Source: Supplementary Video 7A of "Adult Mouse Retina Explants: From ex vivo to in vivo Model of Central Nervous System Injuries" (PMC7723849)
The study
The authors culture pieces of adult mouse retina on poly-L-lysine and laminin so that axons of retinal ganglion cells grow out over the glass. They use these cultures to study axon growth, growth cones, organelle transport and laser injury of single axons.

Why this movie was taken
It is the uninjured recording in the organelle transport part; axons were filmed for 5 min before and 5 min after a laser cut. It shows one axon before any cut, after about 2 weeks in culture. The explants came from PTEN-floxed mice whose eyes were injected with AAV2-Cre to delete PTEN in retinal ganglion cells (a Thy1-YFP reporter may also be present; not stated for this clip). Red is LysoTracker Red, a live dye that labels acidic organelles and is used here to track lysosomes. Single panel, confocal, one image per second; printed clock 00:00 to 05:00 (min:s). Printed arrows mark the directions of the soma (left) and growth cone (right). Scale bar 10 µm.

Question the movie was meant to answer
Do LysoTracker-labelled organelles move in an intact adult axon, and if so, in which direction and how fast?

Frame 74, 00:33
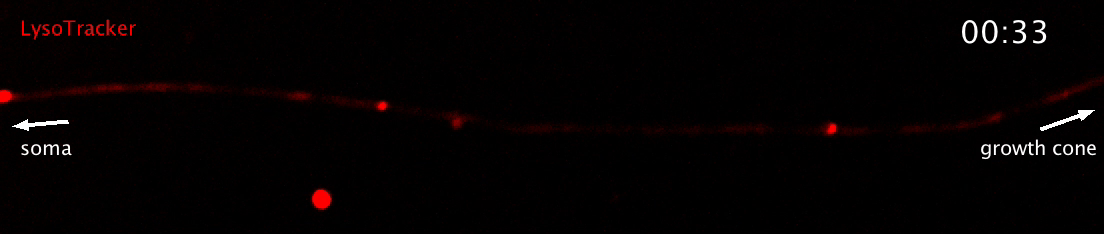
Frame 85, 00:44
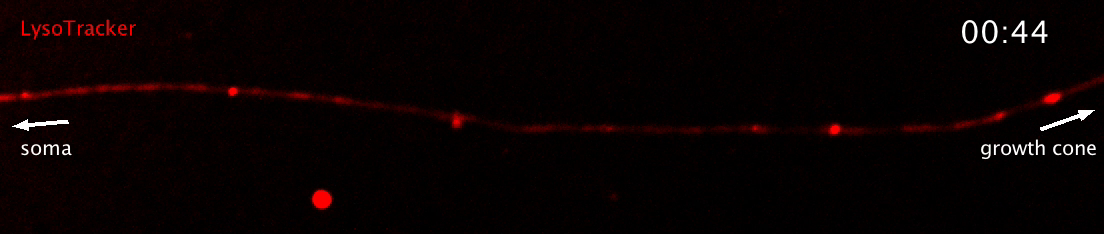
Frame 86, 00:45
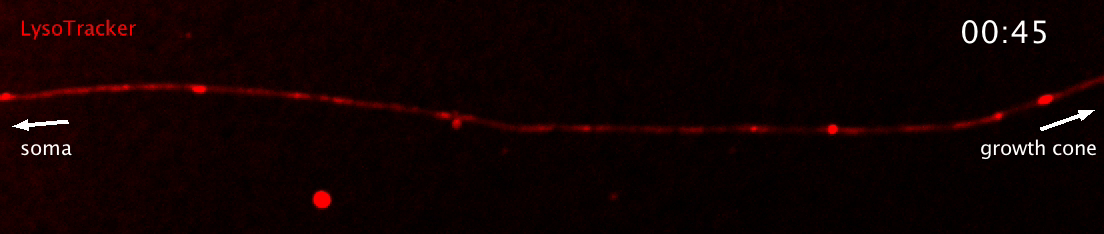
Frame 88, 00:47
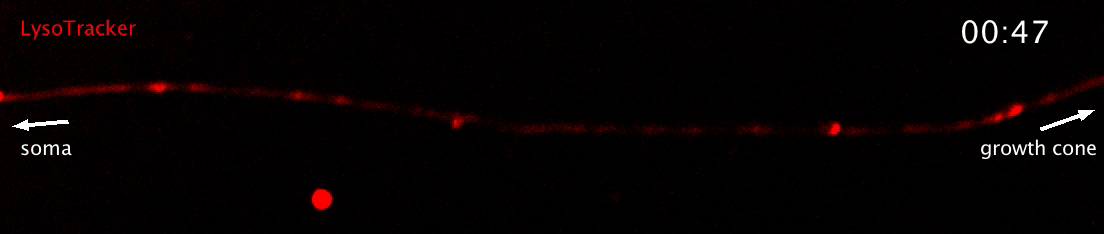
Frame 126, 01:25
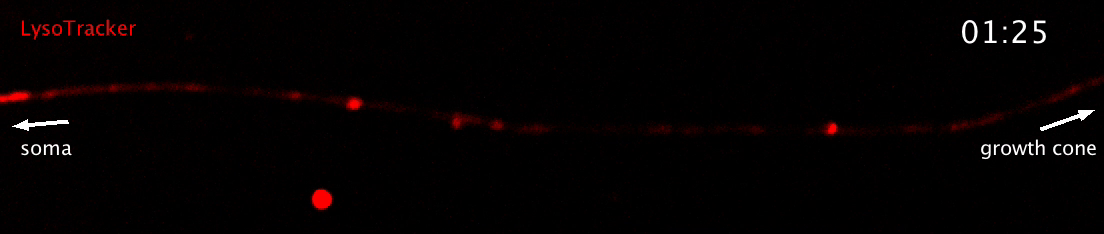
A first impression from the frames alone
A further recurrent slowing and halting place just past the docked organelle. Seen: three somaward organelles lose speed at nearly the same place after clearing the docked organelle. The fast runner slows at 00:32-00:33, the former leader slows and lingers at about 04:14-04:24, and the third organelle stops there by 04:51 and remains to 05:00. Their positions agree within about 1 µm, although the events are minutes apart and the incoming speeds differ. The notes describe each slowing as independent and list only the site nearer the soma as shared. No strong resident organelle marks the spot. Inference: a local track feature such as a microtubule end or a MAP/tau-rich patch may reduce dynein engagement here. Chance is possible with three events, and others pass through.

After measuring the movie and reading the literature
Lysosomes sometimes pause in one axon stretch
In one nerve fibre, 4 of 9 tracked crossings by acidic organelles heading to the cell body (3 of 8 if two are the same object) halted within the same 2-3 micrometre stretch while 5 ran through, a clustering that chance alone could give.

Acidic organelles travel mainly toward the cell body in this uninjured retinal axon and many stop on the way. Does a place 7 µm past a docked organelle stop them more than elsewhere? Of nine tracked crossings, four halt there and five pass; two of the four may be one object, making it three of eight. The decisive test of cause, a map of microtubules, ER or mitochondria, cannot be run on this movie, and the chance tests are borderline at best.

I straightened the axon into a kymograph and followed 15 paths. A bright bead stays within a pixel, so drift is excluded. Two of the reader's three events are real halts: the former leader lingers about 15 s, with a reversal, over 2.4 µm; the third organelle stops at 04:51 and stays to the end. The fast runner only slows to 0.8-1.1 µm/s for two seconds, unremarkable for this axon. The reader missed a 9 s halt at 02:42 and a jittering organelle at 02:20.

Mean transit through this stretch is second slowest of 86 windows, but the median is an ordinary 4 s, and the window 2 µm further out ranks 50th. A cluster as good arises somewhere on the axon in 5-8% of shuffles, or about half if the two doubtful organelles are merged; under narrower windows the best place is elsewhere, at x=195-197. Using only crossings the reader did not cite, two of six halt (P=0.05-0.11), or one of five merged (P=0.29-0.40).

Pauses do lie nearer dim static puncta than chance, also with this stretch left out (P=0.02-0.03). A dim resident sits at x=366, and after the laser cut the same axon holds a bright stalled punctum there. Against this, the halts are up to 2 µm from that resident, and sharing of pause places elsewhere on the axon is not significant (P=0.16-0.20).

I lean slightly to an ordinary pause stretch shared with residents (45%) over coincidence (40%). A microtubule end or tau patch is untested. The claim covers one axon only.

The source paper reports about 50% pausing time and plots a kymograph, but the text I read does not discuss place; its other viewed figures hold no lysosome data. Recurrent pause places are known in worm axons (PMC7873188), and late endosomes in retinal axons pause on mitochondria (PMC6333918). This is at most a weak new case of a known kind.

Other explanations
1. Coincidence of frequent pauses (about 40%). For: 24 pauses over 615 µm of track; scan P=0.05-0.08, or about 0.5 merged; held-out P=0.05-0.40; off-site sharing not significant (P=0.16-0.20). Against: with the stretch included, pairs of tracks pausing within 1 µm exceed chance (P=0.008-0.04), although within 2 µm this is P=0.02-0.11.
2. A microtubule end or MAP/tau-rich patch, the reader's idea (about 12% as the specific cause). For: a mix of stoppers and passers at one place is how such sites are picked in worm axons. Against: untested here; halts last 8-15 s, are spread over 2-3 µm and one includes a reversal.
3. Artefact of drift or contrast (<3%). Against: bead fixed; organelles visible in single frames.
4. Influence of the docked punctum at x=456. Against: 7 µm away and beside the track; transit of the stretch between is 2-4 s.

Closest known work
PMC7873188 (opened) is nearest: in C. elegans axons, places where vesicles often pause while about 73% traverse are taken as microtubule ends, citing earlier anatomy; sites with already stalled vesicles were excluded because these may cause the pause. Same: recurrent pause place with stoppers and passers. Differs: synaptic vesicle precursors, at least 5 pausing and 10 traversing vesicles per site; here 4 and 5, no microtubule data.
PMC6333918 (passages opened): Rab7a late endosomes in retinal ganglion cell axons often pause on mitochondria. Same: cell class and acidic cargo. Differs: mitochondria are not labelled here.
PMC11544082 (abstract only): signalling endosomes and mitochondria accumulate at the distal node of Ranvier in mouse nerve.
Left as new: only a possible example in one adult mouse retinal axon in culture.

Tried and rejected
A first waypoint tracker lost track M because of NaN values; replaced by a local-maximum tracker. The first 7B kymograph was swamped by a drawn outline; redone with a narrow band. The fast runner as a halt: rejected by step speeds. The single point x=382: replaced by windows. My earlier statement that pause places are shared along the whole axon: withdrawn after the off-site test. Searches for repeated-stop sites of lysosomes in mammalian axons gave no closer match.

